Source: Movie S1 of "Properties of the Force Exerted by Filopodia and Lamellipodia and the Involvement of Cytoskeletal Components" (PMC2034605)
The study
The authors grow neurons from dorsal root ganglia of 10 to 12 day old rats on poly-L-lysine-coated glass, and use optical tweezers holding 1 µm beads to measure the forces exerted by the filopodia and lamellipodia of their growth cones (the tips of the growing neurites).

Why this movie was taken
It is part of the basic description of growth cone motion, before the force measurements. The caption mentions no trapped bead and no drug. Neurons were cultured for 24 to 48 h and given nerve growth factor; the dish was kept at 37°C. Imaging is label-free differential interference contrast (DIC), so grey levels show optical relief, not a marker. The four panels show the same growth cone at four focal planes, labelled z=0 µm (coverslip surface, top left), 1 µm (top right), 2 µm (bottom left) and 3 µm (bottom right). The four planes were scanned every 5 s; the clock at upper right is in seconds and runs from 0 to 195. Scale bar 2 µm.

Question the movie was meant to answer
How do the parts of a growth cone move over time, both along the coverslip and in height above it?

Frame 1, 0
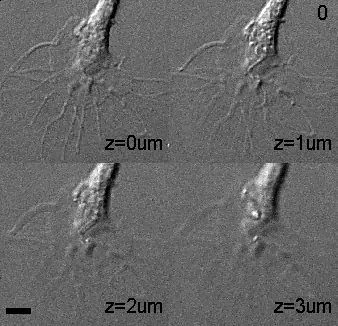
A sensory neuron's neurite ends here in a growth cone, the motile tip that explores the substrate and steers outgrowth. Microtubules and organelles fill the thick shaft and central domain, while actin drives the thin periphery: parallel bundles support filopodia, and a branched network supports lamellipodia. From other work, filaments grow at the leading membrane while myosin II and membrane resistance push actin rearward, so the balance, together with adhesion, decides whether a protrusion extends, stalls or withdraws. The stack asks how these parts move along the glass and above it, before their forces are measured.

At the start, the growth cone is already polarised and spread. The shaft, about 2 µm wide, keeps strong relief up to 3 µm, and its granular texture probably reflects vesicles and other organelles. It ends in an oblique ridge, sharpest at 1–2 µm, where the thick body gives way to a low periphery. Just beyond it, two raised knobs sit among the filopodial roots and keep relief at all four heights, so the periphery is not uniformly flat. From there filopodia several micrometres long fan out, clearest at the coverslip and nearly lost by 2 µm, so most lie on or near the poly-lysine. A thicker, curved process on one flank is crisp at 0–1 µm, clear at 2 µm and faint at 3 µm, so part of it probably arches off the glass. No broad lamellipodium is distinct yet, and one frame cannot show which protrusions are growing.

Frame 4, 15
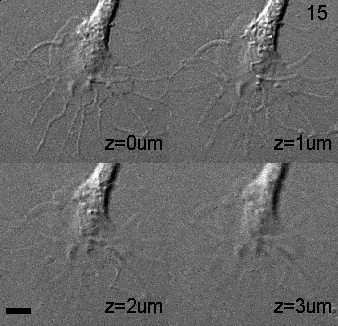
The growth cone is reorganising its periphery unevenly while the shaft holds its position, consistent with each filopodium having its own balance of actin assembly, retrograde flow and adhesion. On the flank opposite the arched process, a short stub at the start has become a filopodium extending obliquely from the body, in focus at 1 µm. Its tip reaches about 1 µm farther out in 15 s, around 0.07 µm/s, close to the 0.1 µm/s measured for filopodia of such neurons in other work (PMC4713067). Tip polymerisation could therefore account for it, although tilting into the focal plane would add apparent length.

Just below it, a straighter process now stands out from the front of the central domain, and a third, curved one shows at 2–3 µm. So not all the forward fan hugs the glass: some filopodia now project upward. The arched process has dimmed at 2–3 µm and its outer part has shifted, so it has probably lowered or bent.

The oblique ridge has lost its clean line and the granules have rearranged, suggesting that the central domain is remodelling too. Most forward filopodia keep their paths, probably held by adhesion.

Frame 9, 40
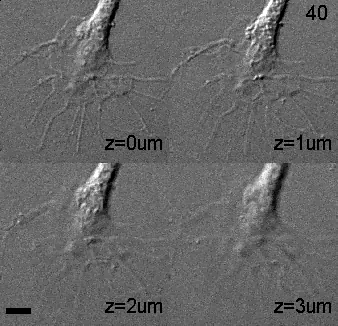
The growth cone is turning over its side filopodia while its forward fan stays anchored. The oblique flank filopodium that had extended by 15 s collapses to a stub by 20 s, with a faint limb turned the other way at 2 µm, so it probably swung as it withdrew. After 35 s a nearly horizontal process, about 2 µm long by 40 s, leaves the same flank near the glass. It is more likely a replacement than the old filopodium.

Below it, the long lateral filopodium has lost its outer bend and runs straight at 0–1 µm. This suggests rising tension, as when myosin-driven rearward flow pulls on an adherent bundle. The arched process has also straightened, and a second strand runs beside it at 1 µm, so it may be splitting or joined by a neighbour. It is visible again at 2 µm, so the earlier lowering was not lasting.

Of the two knobs at the front of the central domain, the axial one loses about half its relief at 3 µm, while the one on the arched side stays sharp up to 3 µm. The front is therefore flattening on one side only; the persistent knob is probably folded, actin-supported membrane. Short links now cross between filopodial bases, but no clear lamellipodium has formed.

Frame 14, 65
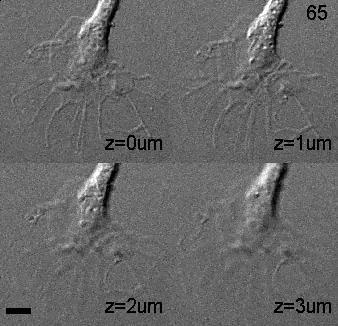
The growth cone is lifting its exploration off the glass on the arched side and piling up membrane behind it. By 45 s the arched process has lost its outer 2 µm at the coverslip, but a strand at 2–3 µm still reaches as far out, so its tip has probably let go and risen rather than withdrawn. At 55–65 s that outer strand bends forward and becomes patchy at 3 µm, while the thick part behind it buckles into a curl.

On the same flank, a forward side filopodium swings the other way: its tip appears at 2–3 µm around 50–55 s, then by 60 s the process lies as a long line near the glass, its end curved by 65 s. It seems to have probed above the substrate before landing.

Behind these filopodia, the persistent knob widens from about 55 s into a bar-shaped fold with relief at all four heights, the clearest sign yet of raised, ruffle-like membrane. A second mound rises opposite among shortened lateral filopodia. Crowding of membrane by rearward flow would explain both, though DIC cannot show the actin.

The forward fan is less fixed than I suggested: one member now bows sideways, and another process crosses a neighbour near its outer end. The coarse-granuled central domain has narrowed and its front has rounded at 2 µm, probably as contents were drawn back.

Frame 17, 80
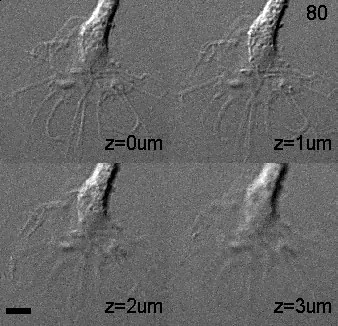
The growth cone is consolidating its centre while its filopodia shift between slack and taut. The granular central domain keeps narrowing and drawing back, and its receding front exposes filopodial roots that run into it as long straight bundles. Two bundles now lie crosswise just ahead of it at 0–1 µm; these may be side filopodia pulled into line or transverse actin arcs, which DIC cannot tell apart. The fold on the arched side tightens into a sharp bar about 1.5 µm long that stands through all four planes, and the mound opposite turns granular.

The curled end of the arched process has opened out. From 75 s it sends a strand obliquely forward at 3 µm, and by 80 s two nearly parallel strands at 2 µm, so its exploration above the glass continues. The forward side filopodium that had landed is straight along most of its length at 0–1 µm, but at 80 s its end stands at 2 µm, so tension does not depend on a firmly attached tip. Two fan members instead bend into hooks, one on each side, probably because they lost tip adhesion; in other cell types, twisting of the actin core also bends and buckles filopodia (PMC8960877). The raised process opposite disappears from 3 µm within 5 s, more likely swinging away than disassembling.

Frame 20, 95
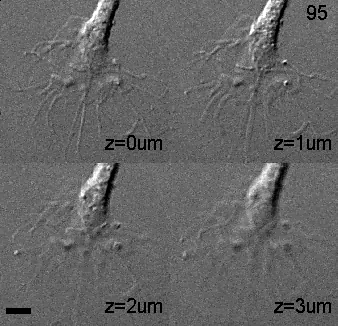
The growth cone keeps its centre nearly in place while its filopodia work above the glass. The arched process's raised strands lose focus at 85–90 s, then by 95 s two diverging strands stand at 2–3 µm, the outer reaching roughly half a micrometre farther than at 80 s. The forward side filopodium now ends in a compact knob, sharp at 2–3 µm from 85 s on, so its raised end has probably curled up or swollen.

The crosswise bundles swing into an inverted V at 85 s, and an oblique ridge links the central domain to the arched-side fold until 90 s, then fades. This looks like a brief tug or fold in the actin-rich transition zone rather than lasting advance. The fold itself persists at all heights. Opposite, a round body appears beside the shaft by 90 s, and the granular mound condenses into a second one; they may be upturned filopodial ends or folded membrane.

The axial bundle stays straight, probably anchored. The hook on the arched side opens; the other loses its visible link to the cone while its kinked outer end stays, suggesting local adhesion.

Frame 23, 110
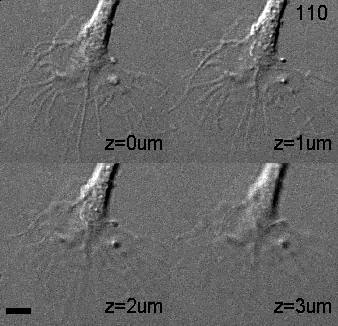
The growth cone swings a long filopodium down and forward on the arched side and spreads a thin sheet beside it. At 100 s two compact spots sit at 3 µm beyond that flank; by 105 s they are gone and a long smooth process curves forward from the shaft at 1 µm, traceable at the coverslip too. The spots were probably upturned tips, so the earlier "knob" need not have been a swelling. The process gains more than 3 µm of reach within 5 s, several times faster than the 0.1 µm/s at which filopodia of such neurons extend in other work (PMC4713067), so swinging down or unfolding must have supplied most of it. By 110 s another strand stands on the same flank at 2–3 µm, so not all of this group has come down.

Between this filopodium and the axial bundle, low relief spreads from the central domain and meets the persistent fold, whose edge lengthens and stays visible at 3 µm: a possible raised lamellipodium or ruffle. Opposite, a raised strand arches toward the round body beside the shaft, while the long lateral filopodium fades and the kinked remnant disappears, so its inferred local adhesion was brief. The axial bundle holds.

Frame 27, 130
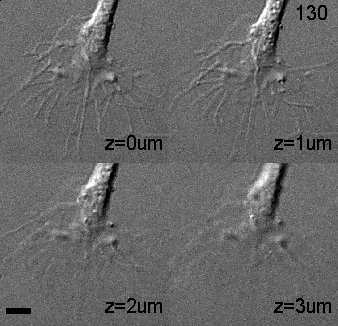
The growth cone pulls its raised membrane into compact folds while its filopodia keep exploring. The sheet edge on the arched side, still a ridge at 115 s, shrinks to a thick patch visible up to 3 µm by 130 s. This is more like a ruffle folding back than a lamellipodium advancing; in other growth cones of this type, lamellipodia stand highest at the end of retraction (PMC4713067). Opposite, the strand arching at 3 µm reduces to a small spot, and the larger round body broadens into a curved fold reaching toward the axial bundle. It was therefore probably never a free vesicle, but folded membrane or a filopodial end.

The long filopodia on the arched side now separate clearly: one leaves the shaft and runs nearly straight for over 6 µm at 2 µm height; another lies lower and nearer the cone. A lateral filopodium several micrometres long also stands out opposite at 1 µm by 130 s, having grown or swung into that plane.

The central domain's rounded front breaks up at 115 s, and a few granules lie farther forward by 125 s, but there is no clear advance. The axial bundle holds.

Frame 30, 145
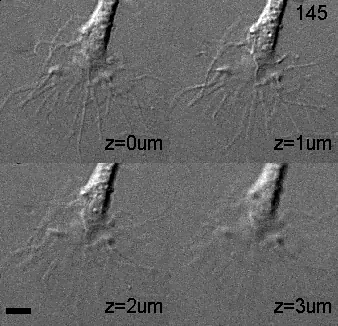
The growth cone is compacting its raised folds while its filopodia bend and change height, so the rim stays active without moving forward. On the arched side, the process that ran straight for over 6 µm is clear at 2 µm at 135 s, extends at 3 µm at 140 s, and is lost from that path in every plane by 145 s. It rose before it vanished, so it may have swung above the stack or turned forward: a process at 1 µm now leaves the shaft and bends sharply forward, although overlapping neighbours prevent certain matching. The hooked end of an older strand stays at the coverslip. Nearby, the thick ruffle patch narrows into a ridge at the filopodial roots, consistent with further folding.

Opposite, the curved fold sends out a short raised strand at 135 s, which is gone by 145 s as the fold flattens into a ridge pointing to the axial bundle. The fold's core shifts about 0.4 µm toward the shaft in 15 s, as rearward flow would carry it. The axial bundle kinks near its root but keeps its outer course at the coverslip, suggesting a local pull against a still-adherent distal part. The small round body beside the shaft gives way to a filopodium about 2 µm long at 1 µm, so it was probably an upturned tip.

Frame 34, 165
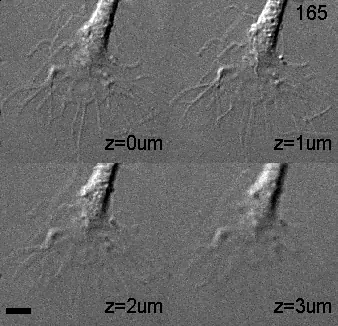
The growth cone is concentrating its raised membrane on the arched side while flattening the other side. The ridge at the arched-side filopodial roots grows into an elbow-shaped fold, clear at 2–3 µm by 165 s, with two straight filopodia diverging from it at 1 µm. They probably anchor the fold as rearward flow and tension pile membrane behind them. Opposite, the curved fold breaks into small spots from 150 s, probably as its membrane is reabsorbed or spreads.

Ahead of the central domain, a smooth, low area with a rounded front becomes visible at 0–1 µm from about 160 s. The axial bundle's root disappears there, while its outer part holds. A thin lamellipodium may be filling between the filopodial bases, although DIC cannot exclude loss of the root alone.

On that flank, a long filopodium lies sideways near the glass at 160 s, and an oblique distal stretch stands at 1 µm by 165 s. If it is the same one, it swept round, too fast for growth alone. The shaft holds.

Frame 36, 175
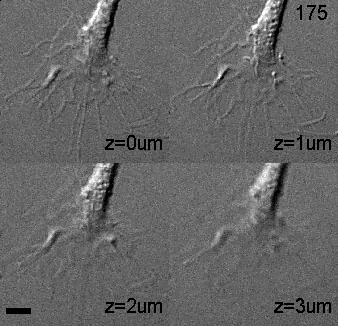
The growth cone is putting its arched-side fold under tension and lifting it, while the opposite flank stays quiet. The elbow-shaped fold straightens into a tapered ridge by 175 s, and the two filopodia that diverged from it now meet in a short common stem at 1 µm, as if their bases were zipping together. A filopodium running out from the ridge stands out at 2 µm by 170 s and at 3 µm by 175 s, so at least part of this group is rising off the glass. My view of these filopodia as anchors therefore holds, at most, for the lower ones.

Opposite, the small spots keep their places at 0, 1 and 3 µm. The arch that shows there at 2 µm at 175 s is an exact repeat of the 135 s picture left by video compression, so it is no evidence of a new ruffle.

Ahead of the central domain, filopodial roots show faintly again where the smooth area was, which weakens the case for a broad lamellipodium there. A fine curved edge instead begins to link the fold with the central domain at 1–2 µm from 170 s, perhaps a narrow web of membrane between filopodial bases. The shaft and outer axial bundle hold.

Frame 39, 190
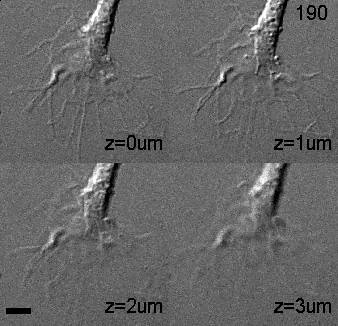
The growth cone is spreading a thin web beside its arched-side fold while the filopodia there return toward the glass. The tapered ridge kinks back into an elbow between 180 and 185 s, and its two filopodia separate again, so the zipping I proposed at their bases was short-lived. The filopodium seen at 3 µm is lost by 185 s; by 190 s one runs outward at 1–2 µm and another points obliquely forward at 0–1 µm, probably lowered as tension redistributed.

The fine edge between fold and central domain sharpens from 180 s at 0–1 µm and from 185 s at 2 µm, bounding a smooth area that is probably actin-filled membrane between filopodial bases. This strengthens the case for a small lamellipodium, though not for net advance.

Opposite, the compact spots lengthen into short strands at 0–1 µm by 180 s and join into a low ridge by 190 s, consistent with modest membrane remodelling; the arch that flashes at 2 µm there at 185 s is again a compression copy. A side filopodium straightens into view from 185 s, reaching 2 µm by 190 s, while the distal oblique one bends into a hook by 185 s and leaves only a short stretch, suggesting buckling and partial withdrawal or tilting. The shaft and outer axial bundle hold.

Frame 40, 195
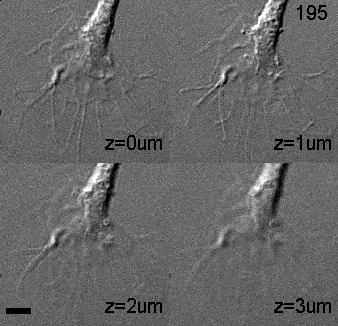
The growth cone ends the movie still redistributing height among its filopodia, with no visible net advance. On the arched-side fold, the forward oblique filopodium straightens at 1 µm, sharpens at 2 µm and is faintly traceable at 3 µm while fading at the glass, so it has probably lifted again; its lowering at 190 s was brief. Its outward neighbour does the reverse, weakening at 2 µm. The two seem to tilt independently, although a shift of the shared fold could contribute.

A straight forward filopodium now stands out at 1 µm, crossing its hooked neighbour. Opposite, the side filopodium's tip reaches about 0.6 µm farther in 5 s, a rate compatible with actin assembly, though unbending could add reach.

The web keeps a sharp edge beside the fold and becomes patchy only toward the central domain, so this small, lamellipodium-like sheet has lasted at least 15 s. The opposite ridge breaks into short oblique ridges, consistent with modest remodelling there. The shaft and outer axial bundle hold, so over 195 s the rim has explored in three dimensions around a nearly stationary core.

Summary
The growth cone explores through an actin-driven rim around a microtubule- and organelle-rich core. From other work, filopodia and ruffles reflect a balance between actin assembly, myosin-driven rearward flow and adhesion; this unlabelled movie shows only the resulting shapes. At 0 s a filopodial fan lies mostly near the glass, two raised knobs sit at its roots and one flank process arches above it. At 45–65 s the outer 2 µm of that process lifts off the glass to 3 µm while the part behind it curls; it sends strands forward above the glass from 75 s, and by 105 s a long process curves forward there. From about 55 s the arched-side knob becomes a fold reaching at least 3 µm, which persists to the end: it spreads a sheet edge near 110 s, compacts by 130 s and forms an elbow with radiating filopodia by 165 s. A second mound rises opposite by 65 s and breaks up from 150 s. Both creep toward the shaft at about 1 µm/min until then. Meanwhile the granular central domain narrows, the shaft holds, and the outer axial bundle keeps its place. The neurite makes no visible net advance.

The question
The movie answers it partly: well for filopodia, less well for lamellipodia. Along the coverslip, filopodia extend, retract, sweep, bend and straighten within seconds, while some forward bundles barely move (0, 65, 110 and 195 s, z=0). In height, many remain within about 1 µm of the glass, but some reach 2–3 µm and switch planes within 5–10 s (40–50, 100–105 and 190–195 s). Folds rise to at least 3 µm and change over tens of seconds (65, 110, 165 and 195 s); a small web between fold and central domain is clear from about 180 s to the end, but broad, flat lamellipodia are only tentative (160–165 s). The shaft exceeds 3 µm throughout. One cone, 1 µm steps and overlapping processes limit tracking, and video compression copies old patches into a few late frames, notably the opposite flank at 2 µm from 175 to 190 s.

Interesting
First, some filopodia change reach or direction by micrometres within 5–10 s: more than 3 µm between 100 and 105 s, against extension of about 0.1 µm/s in other work on such neurons (PMC4713067). Swinging or unfolding at the base probably supplies most of this; twisting of the actin core, known in other cells (PMC8960877), could drive it. I am moderately sure, because overlap could mimic this. Fast volumetric imaging of membrane and actin, with photobleached marks, would separate pivoting from growth.

Second, the axial bundle's outer part and thin strands beside the shaft stay at the glass for 195 s while neighbours turn over. The strands may be retraction fibres, and both may be adhesive anchors. I am confident of the persistence, less so of the function. Interference reflection imaging, adhesion markers and laser cutting would test for contact and tension.

Third, the central domain narrows while the arched-side fold enlarges and both folds drift toward the shaft. This could mean neurite consolidation alongside membrane carried and piled up by rearward actin flow. I am fairly sure of the narrowing and drift, but a causal link is a guess. Microtubule, actin and myosin II reporters, with acute myosin inhibition, would test it.

